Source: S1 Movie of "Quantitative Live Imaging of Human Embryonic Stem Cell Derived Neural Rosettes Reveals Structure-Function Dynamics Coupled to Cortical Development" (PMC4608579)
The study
The authors grow neural rosettes, multicellular structures of neural stem cells arranged around a lumen, from human embryonic stem cells. They film them live and develop image-based measures of the direction and speed of motion inside them, comparing rosette stages and drug treatments.

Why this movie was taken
It is part of the basic description of untreated early radial glial (E-RG) stage rosettes, about day 14 of culture. Cells are from the H9-derived HES5::eGFP reporter line; green is cytoplasmic GFP in Notch-active cells, used as a neural stem cell marker. There is one panel, showing two time-lapses one after the other: first GFP (green), then the matched phase contrast (grey) of the same field, so time restarts when the channel changes. Widefield microscope, one image every 5 min, about 250 min per channel. No clock is printed. Rosette outlines and centres are not marked. Scale bar 50 µm.

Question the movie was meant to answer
How do cells move within early-stage rosettes, is there any pattern relative to the rosette centre, and do the two channels agree?

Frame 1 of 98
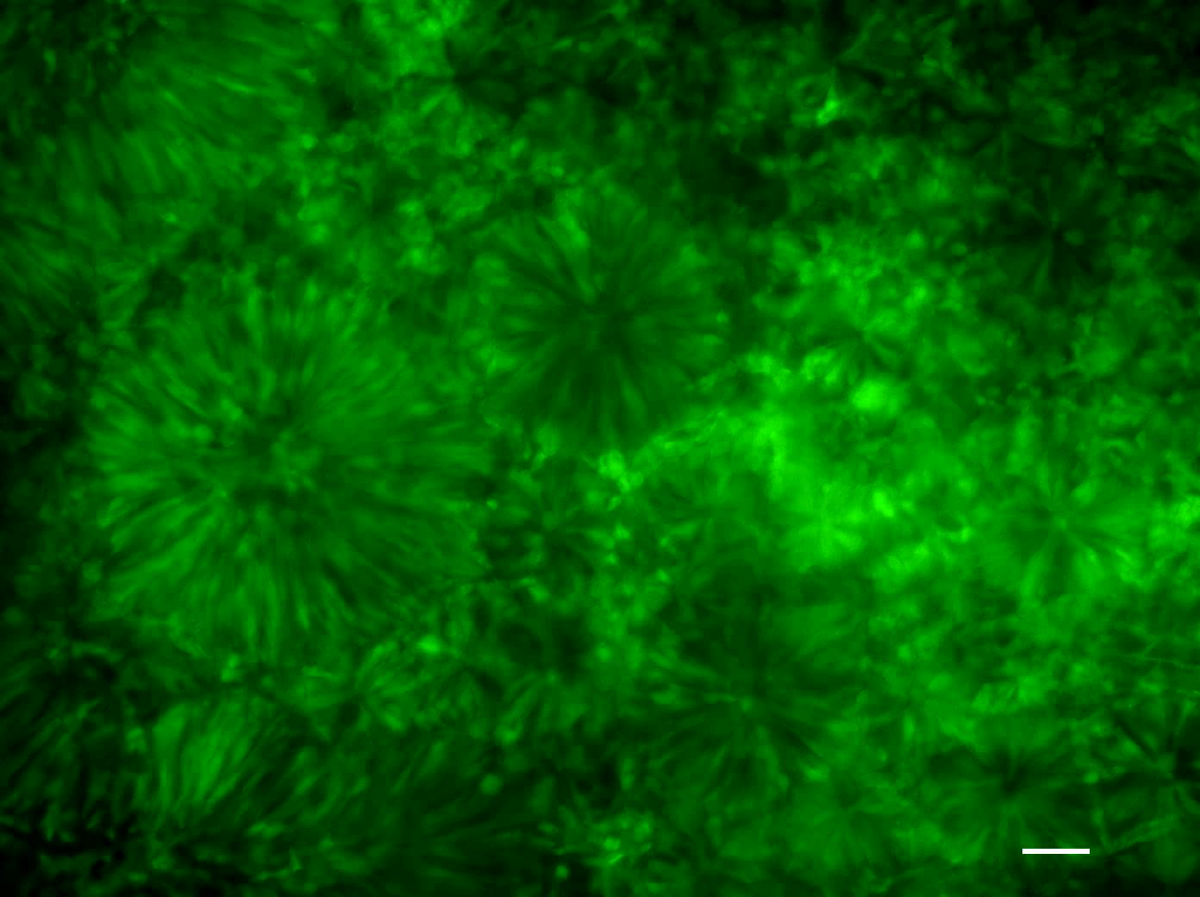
Human neural stem cells have assembled here into rosettes, a culture counterpart of the neural tube epithelium. Each elongated cell points its apical end at a central lumen, where, in other work, junctions hold neighbours together, and extends its basal end outward. In such epithelia the nucleus travels along this axis with the cell cycle: DNA is copied away from the lumen, the nucleus returns apically in G2, and the cell rounds up and divides at the lumen. Notch signalling between neighbours sustains the stem cell state by switching on HES5, which the GFP reports. The movie will test whether motion follows this radial axis.

At the start, radial order is already established. The largest rosette, nearly 300 µm across, is a dense wheel of GFP-positive spokes around a centre with short, rounded profiles, possibly apical ends or dividing cells. Its smaller neighbour converges on a dimmer centre, and several little rosettes lie beyond. Nearly all the tissue carries GFP, so Notch activity is or recently was widespread. The brightest cells, packed between rosettes without clear radial alignment, may express more HES5, but widefield light from thicker layers could also explain this. A single frame cannot yet show movement.

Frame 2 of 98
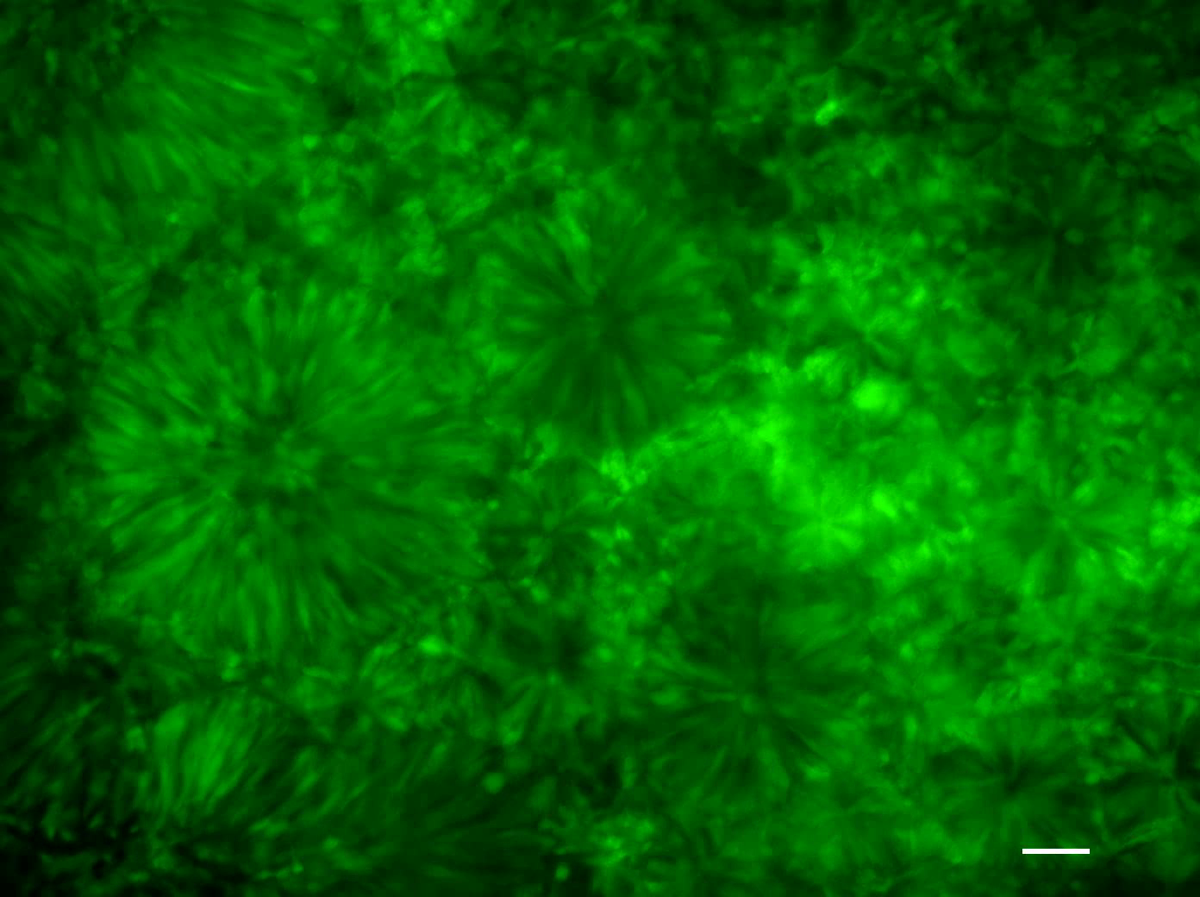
The rosettes hold their architecture over this first 5 minutes: the large and neighbouring rosettes keep the same centres, outlines and radial spokes. The stem cells therefore stay anchored as a coherent epithelium, and any movement must take place inside a scaffold that is stable on this timescale. Between rosettes and in the small rosettes beyond, individual GFP-filled cell bodies change slightly in shape and sharpness, but none makes a clear step toward or away from a lumen. Beside one dim small centre, a smooth, rounded GFP-positive cell lies about 15 µm from the point where the spokes meet. Its shape and apical position suit a cell rounding up for mitosis, though it has not divided yet.

This quiet is expected: in other neural epithelia nuclei generally travel at a fraction of a micrometre per minute, so one interval would move them only a micrometre or so. GFP brightens by about a tenth across the whole field at once. Reporter protein accumulates too slowly, and Notch switching is too local, to explain that, so illumination or exposure is the likelier cause.

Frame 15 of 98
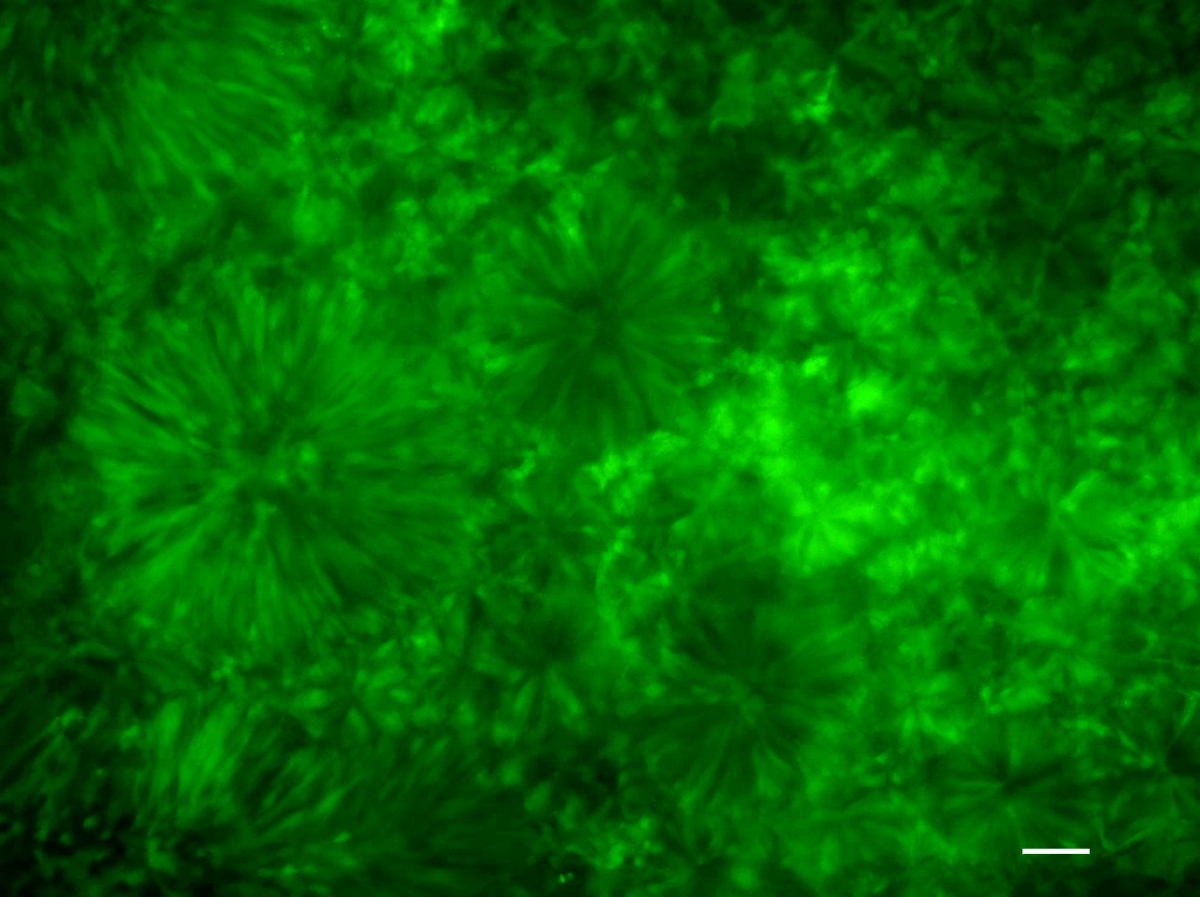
The stem cells now move in and out along their radial axes, and some divide beside the apical centres. At the dim small rosette, the rounded cell splits into two about 15 to 20 minutes into the movie. The inner daughter stays beside the centre, while the outer one shifts basally by roughly 10 µm within minutes. In another small rosette, a bright cell body slides about 13 µm toward the centre over half an hour, rounds up, and divides at about 50 minutes; one daughter then moves back outward. This is the sequence expected of interkinetic nuclear movement: in zebrafish retina, nuclei move rapidly to the apical surface before mitosis and newborn nuclei leave it in a quick basal burst (PMC7538155).

The large and neighbouring rosettes keep their centres while their spokes reshuffle. In the neighbouring rosette, one bright stretch moves outward by about 20 µm over this interval while another moves inward by about 12 µm, so neighbours travel in opposite directions. In a small rosette beside the brightest tissue, one bright body also drifts outward while another stretch of the same spoke brightens nearer the centre, probably moving cytoplasm or a focus change and not HES5 switching. Outside the rosettes, the thin process of one bright cell thickens.

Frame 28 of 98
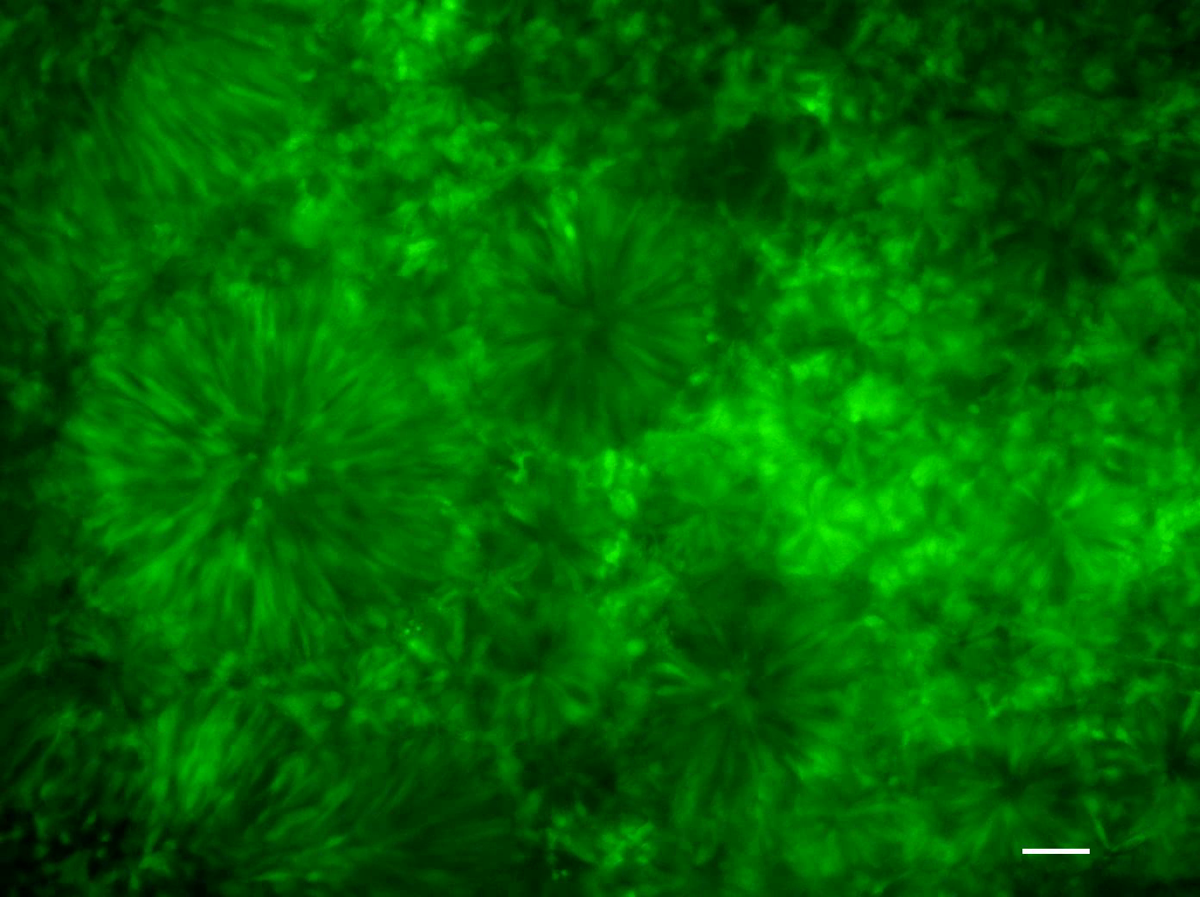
The stem cells keep reshuffling inside rosettes that stay anchored, while the cells between rosettes change shape without an evident radial axis. Over these 65 minutes the large and neighbouring rosettes hold their centres to within a few micrometres, yet their individual GFP-filled spokes are redrawn. In the neighbouring rosette, the bright stretch that was moving outward continues more slowly, by roughly another 10 µm, so basal travel in this epithelium can last two hours.

The clearest change is in the strand of bright cells below the neighbouring rosette. Its thin, curved tail gradually breaks up and fades, while the cells above it become compact, rounded bodies. They are probably retracting processes, though tilting out of focus could look similar. Likewise, the isolated bright cell no longer shows its thin process.

The spoke that brightened earlier has now dimmed. Stable GFP would not decay that fast, so cytoplasm moving through that stretch, or a focus shift, is more likely than Notch switching. Inside the brightest tissue, a tiny rosette now shows clearer petals, possibly through focus alone.

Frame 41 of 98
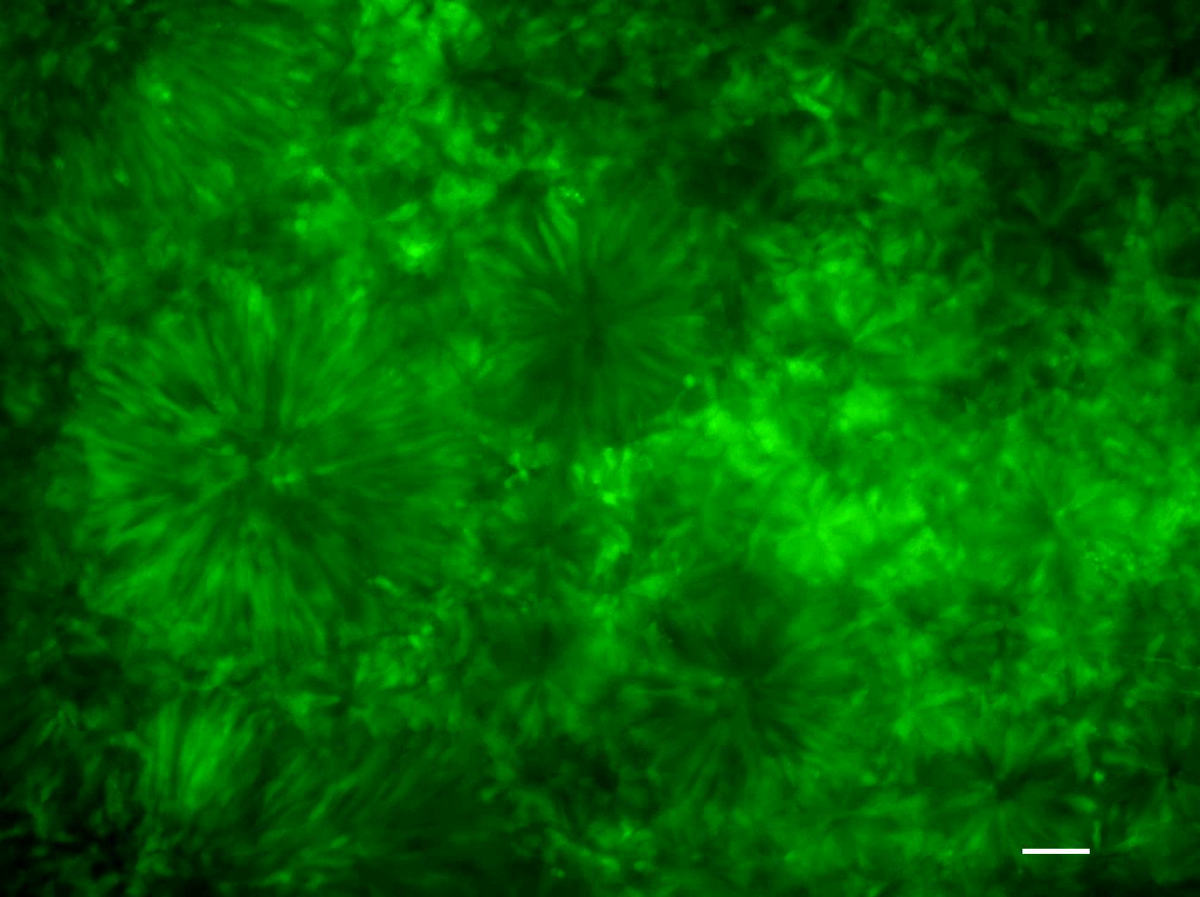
A stem cell in the large rosette divides near its apical centre, within about 40 µm of it. The cell becomes compact, bright and rounded roughly 15 minutes into this interval, stays round for about 20 minutes, and then separates into two equal bodies lying about 12 µm apart. Within 15 minutes the daughters lose their round shape; one thins into a process while the other stays compact nearby. Mitotic rounding lasting tens of minutes near the lumen fits interkinetic nuclear movement.

Elsewhere a cell beside one of the small rosettes in the bright tissue appears to be dying while the epithelium around it stays intact. About 10 to 15 minutes into the interval a tight knot of bright specks appears a few tens of micrometres from that rosette's centre. It scatters, and a second bright body closer in also becomes speckled, leaving a wide cluster by the end. Such fast fragmentation fits apoptotic bodies carrying GFP, and cell death is common in neural progenitor cultures, but GFP alone cannot prove it.

Cells of another small rosette come to show clear spokes meeting at one point, while the tiny petalled rosette blurs, which suggests a focus shift more than new polarity. In the large rosettes, spokes are redrawn again around fixed centres.

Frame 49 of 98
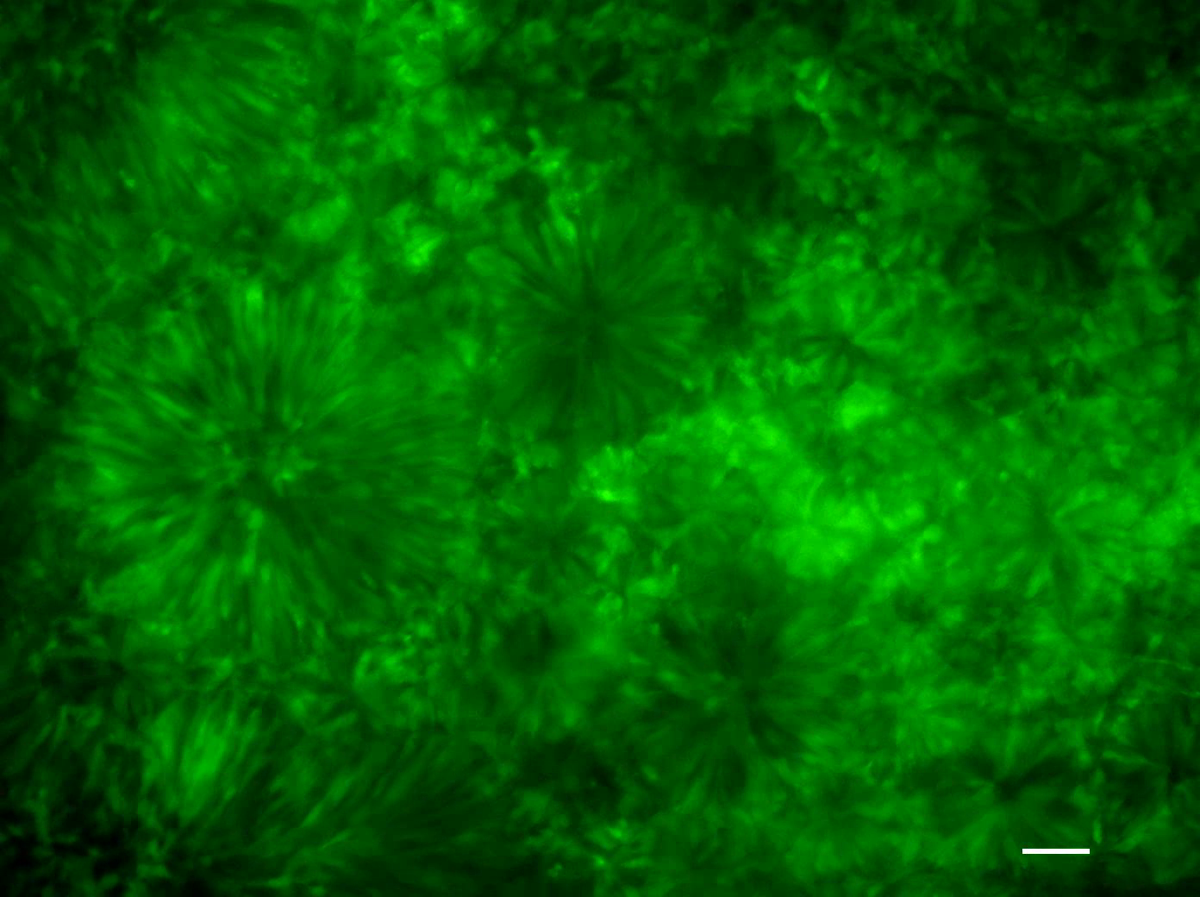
The stem cells continue to redistribute along their radial axes while the rosettes themselves stay put: over 40 minutes the large rosette's centre and rim hold. The compact daughter of the recent division stays rounded beside the centre for another 15 minutes or so and then fades, probably as it elongates or moves out of focus. Next to the lumen, another cell stretch brightens into a distinct radial streak by the last frames, which could be a cell body arriving apically. Toward the rim, one bright body fades over the last 15 minutes or so while a nearby one keeps its place, so neighbours move out of step, as expected if each follows its own cell cycle.

In the neighbouring rosette, a long bright spoke pair shortens as its inner ends withdraw from the centre, and irregular bright cells emerge just outside it. The suspected apoptotic specks no longer stand out by the end; clearance, dispersal or defocus could explain that.

After about four hours, GFP supports in-and-out travel within a stable radial scaffold. Individual cells move both ways and some divide apically, so no strong net inward or outward bias is expected by eye, and none is seen.

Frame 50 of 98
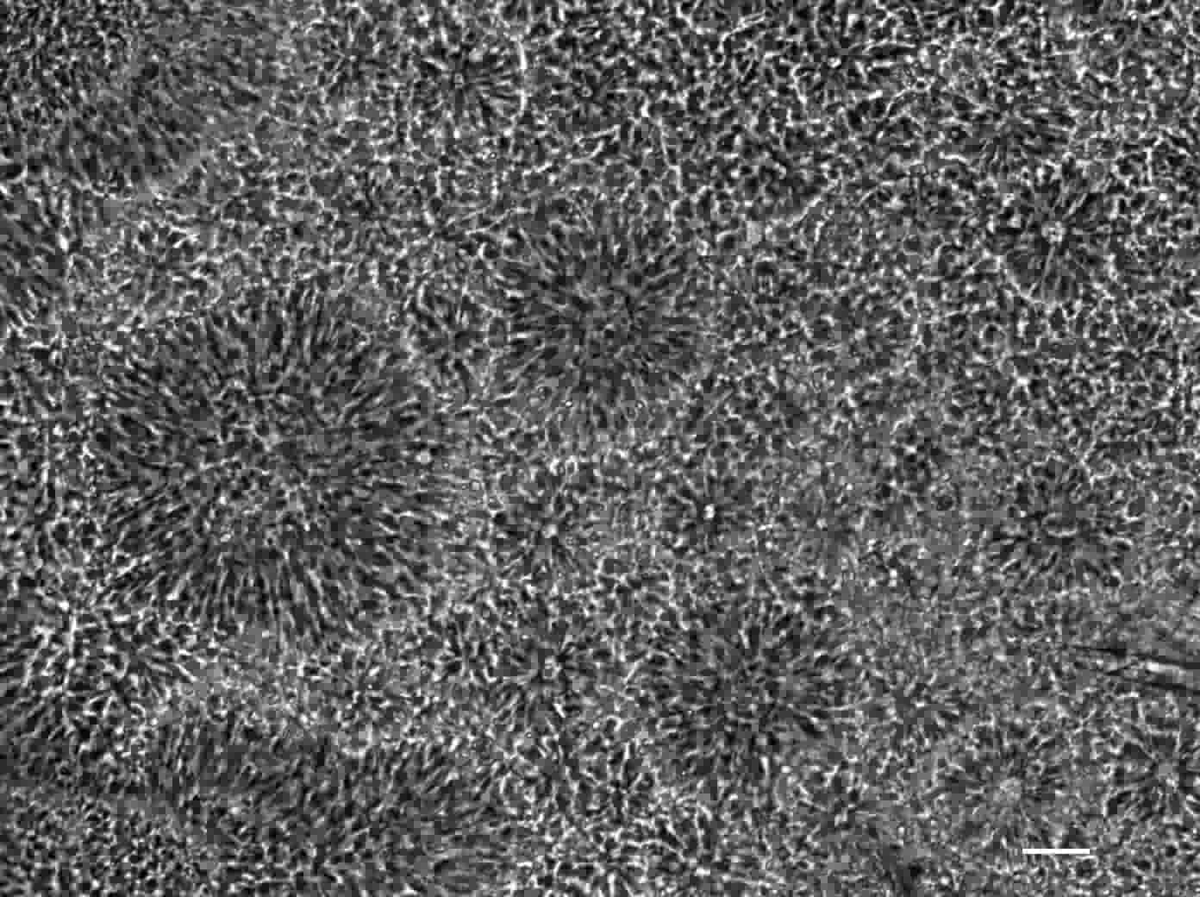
The clock restarts here: this is the first phase contrast view of the same field, so the change of appearance is optical and not a cellular response. Phase outlines all cells by refractive index, whether or not they carry GFP, and it shows the stem cells in the same rosettes. The large rosette and its neighbour centre where GFP placed them, so the two channels agree on architecture.

In the large rosette, elongated cells ring a core of short, rounded profiles, probably cells or apical ends seen end-on, with no clear open lumen at this focus. Several small rosettes instead gather around a compact bright spot, possibly a small lumen or the tightly joined apical ends around it. One lies in GFP-dim tissue, so radial order does not require a strong reporter signal. Others lie in or beside the brightest tissue, which is therefore less disorganised than I first suggested. Motion agreement remains untested.

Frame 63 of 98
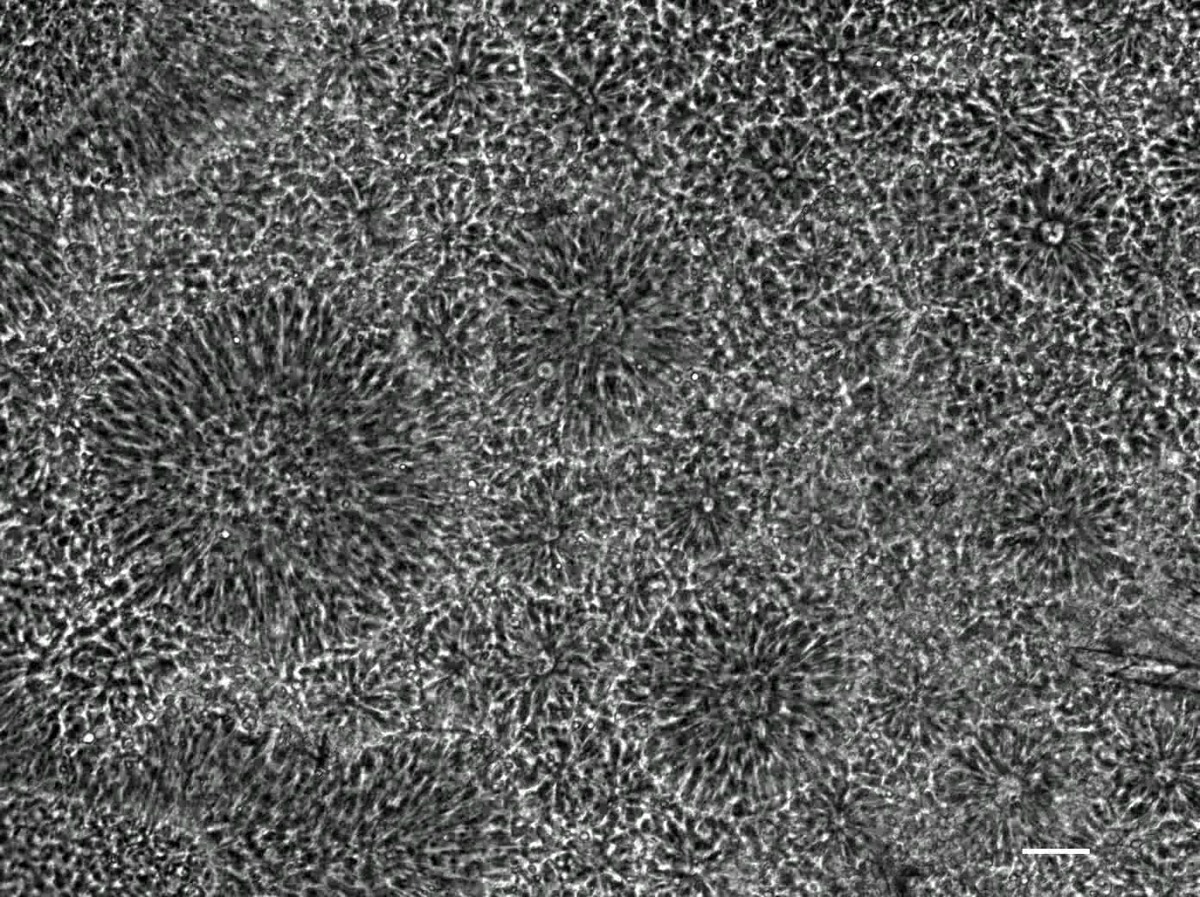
The stem cells move within rosettes that stay anchored, and phase contrast now supports what GFP showed over the matching first hour. The large rosette and its neighbours hold their centres and outlines while individual radial profiles are redrawn. Because phase does not depend on the reporter, this reshuffling is probably real displacement of cell bodies along their apical-basal axes, not changing GFP. The dense profiles also hide events: the division GFP showed beside a small centre at about 50 minutes has no clear counterpart here.

At the small rosette in GFP-dim tissue, the bright centre resolves into a ring within the first 15 to 30 minutes and stays about 15 µm across. The first image already has a bright core of that size, so compression hid the ring and it did not newly open. A small lumen bordered by apical ends is plausible. Another rosette on the same side shows a curved outline at its centre that blurs in the second half, perhaps the edge of a second lumen.

In the neighbouring rosette, a rounded body persists for about 50 minutes, some 50 to 60 µm from the centre, without visibly dividing. That position is unusual for an apical mitosis, so a dying cell or one lying above the epithelium is also plausible.

